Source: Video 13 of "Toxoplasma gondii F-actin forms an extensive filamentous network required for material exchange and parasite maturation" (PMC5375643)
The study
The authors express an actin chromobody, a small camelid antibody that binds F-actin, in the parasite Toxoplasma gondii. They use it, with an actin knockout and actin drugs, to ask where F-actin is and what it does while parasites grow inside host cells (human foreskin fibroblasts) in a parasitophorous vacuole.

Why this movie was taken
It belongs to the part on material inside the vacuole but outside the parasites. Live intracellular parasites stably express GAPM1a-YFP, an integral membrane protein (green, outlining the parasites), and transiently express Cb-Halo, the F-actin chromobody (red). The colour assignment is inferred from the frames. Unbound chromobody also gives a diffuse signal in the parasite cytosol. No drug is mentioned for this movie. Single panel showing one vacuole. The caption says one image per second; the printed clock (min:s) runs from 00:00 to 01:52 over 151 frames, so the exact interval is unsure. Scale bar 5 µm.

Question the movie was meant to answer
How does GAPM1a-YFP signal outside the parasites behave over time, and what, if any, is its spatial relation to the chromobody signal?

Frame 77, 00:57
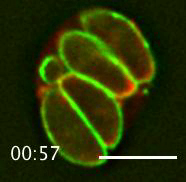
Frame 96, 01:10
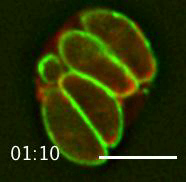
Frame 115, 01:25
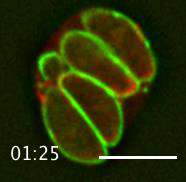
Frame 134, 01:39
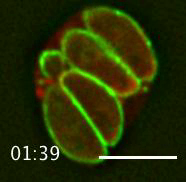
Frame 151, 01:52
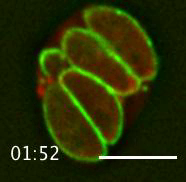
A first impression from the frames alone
A parasite end appears to close into a smooth dome and part from an actin-rich site. Seen: through about 01:00 the fourth parasite's end is flat, weakly outlined and merges with chromobody at its corner. Near 01:03-01:07 its GAPM1a cap is almost unresolved and mixed signal fills the area. It re-forms in pieces by 01:13-01:22. From about 01:30 it is a dim but smooth dome, and the chromobody patch lies outside it until the end. Known: parasites can stay joined at basal ends through a residual body supported by F-actin. Inference: this could be a basal pole remodelling or losing a local connection, leaving actin-rich material in the vacuolar space. The time scale, tens of seconds, is short for a process usually judged from fixed images. The parasite rocking through the focal plane would look similar, so severance is not shown.

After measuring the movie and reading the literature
Actin patch shifts beside a parasite's rounded end
At one parasite end in one vacuole, the end was rounded all along and only dimmed briefly, while the actin-rich signal touching its shoulder was lost over about seven frames and the remaining patch sat about 0.4 micrometre away; whether anything was cut is untested.

The tests that would decide the reported idea cannot be run: there is no z-stack, no exchange measurement in this vacuole, and no marker saying which pole this is. What follows is one end of one parasite.

The end does not close into a dome. After registration and unrolling, its GAPM1a outline keeps the same radius, within about 1 px (0.06 µm), before, during and after the supposed closure. A faint curved cap is already present at frames 60-78. At frames 84-92 the cap loses about 40% of its contrast and then partly recovers. The lateral wall of the same parasite fades with it, the neighbour's tip does not, and the parasite's left wall shifts inward by about 1 px at that time. The likeliest cause is slight tilting or sinking of this parasite; that is inference. The late dome looks clear because overlapping red has gone; its green is at its weakest.

The parting is real but narrow and later. At -60° the chromobody peak lies 1.0 px outside the wall until frame 112 and 7.0 px outside after frame 120; none of 112 early frames and all 32 late frames are separated by 5 px or more. The switch spans roughly frames 115-121, with no step in the wall.

Several measurements weaken a stronger reading. At -50° and -45° red was already that far out in 67 and 79 of 112 early frames; at -75° almost nothing changes. The patch's red falls from 5008 to 3104 and then 2119, so it is not simply one intact body moving, and its centroid moves only about 4 px. A red bar remains at the tip. Loss of a shoulder component, partly by focus, fits as well as detachment. No other opened movie can test a repeat (0 of 5 suitable), and other sites here gave no clean measurement.

The source paper pictures this site in figure 8B ii, including the faded and clear states, but its arrow and text concern a GAPM1a vesicle. Figures 2, 7 and 9 show transport, network collapse and a model, not this event. The nearest opened paper, PMC6744512, reports 'detachment of extracytoplasmic F-actin bundles from the parasite surface' and mobile bundles. What is left is one timed example.

Verdict: cap closure not supported; a local shift of actin-rich signal is seen; severing of a connection is untested.

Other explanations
Focal change shows a different slice of a curved actin structure: about 30% for the parting. For: red falls by about 40-58% across it and the parasite is drifting or tilting. Against: switch takes few frames while the wall drifts slowly; outward track in raw kymograph. 
Loss of a real connection between parasite and actin-rich site: about 10%. For: abrupt and, at -60°, 32 of 32 late frames. Against: off-axis, narrow (-70° to -60°), red was already separate at -50° and -45°, a red bar remains at the tip; continuity untested. 
Basal pole closing or remodelling: about 4%. For: cap fades and partly returns. Against: same radius throughout, lateral wall fades too. 
Codec, display or duplicate frames: under 5%. Chroma blocks exist; no duplicates; the published stills show the separated state. 
Bleaching: accounts for slow decline, not the dip or switch.

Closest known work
PMC6744512 (opened): nearest. Live SIM; legend reports 'Detachment of extracytoplasmic F-actin bundles from the parasite surface'; text describes highly mobile, transiently associating bundles. Same: actin leaving a parasite surface. Different: MyoA label, SIM. I read passages, not the movie. Left as new: only a timed example beside a GAPM1a-marked end. 
PMC5375643 (source, opened): same site pictured, described as vesicle movement. 
PMC5477499 (opened): MyoJ/centrin 2 constriction; FRAP continuity between parasites; no single live parting in the passages read. 
PMC9103881 (opened): basal complex maintains a cytoplasmic bridge, lost when extracellular. 
PMC6372287 (opened): FRM3-dependent residual-body F-actin. 
PMC6147133 (abstract only): premature scission from residual bodies in an ASH4 mutant.

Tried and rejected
Dome formation: no change of outline. Global focus loss: no sharpness dip. Duplicates: none. Rigid drift: the step persists after re-registration without text or scale bar. Corrected from my first draft: I said red brightness was conserved across the move; it is not. I used a lower-region drift control that included the fixed clock and scale bar; withdrawn and replaced by wall tracking above the overlay. Other sites as repeats: not cleanly measurable. Basal identity: undecidable.

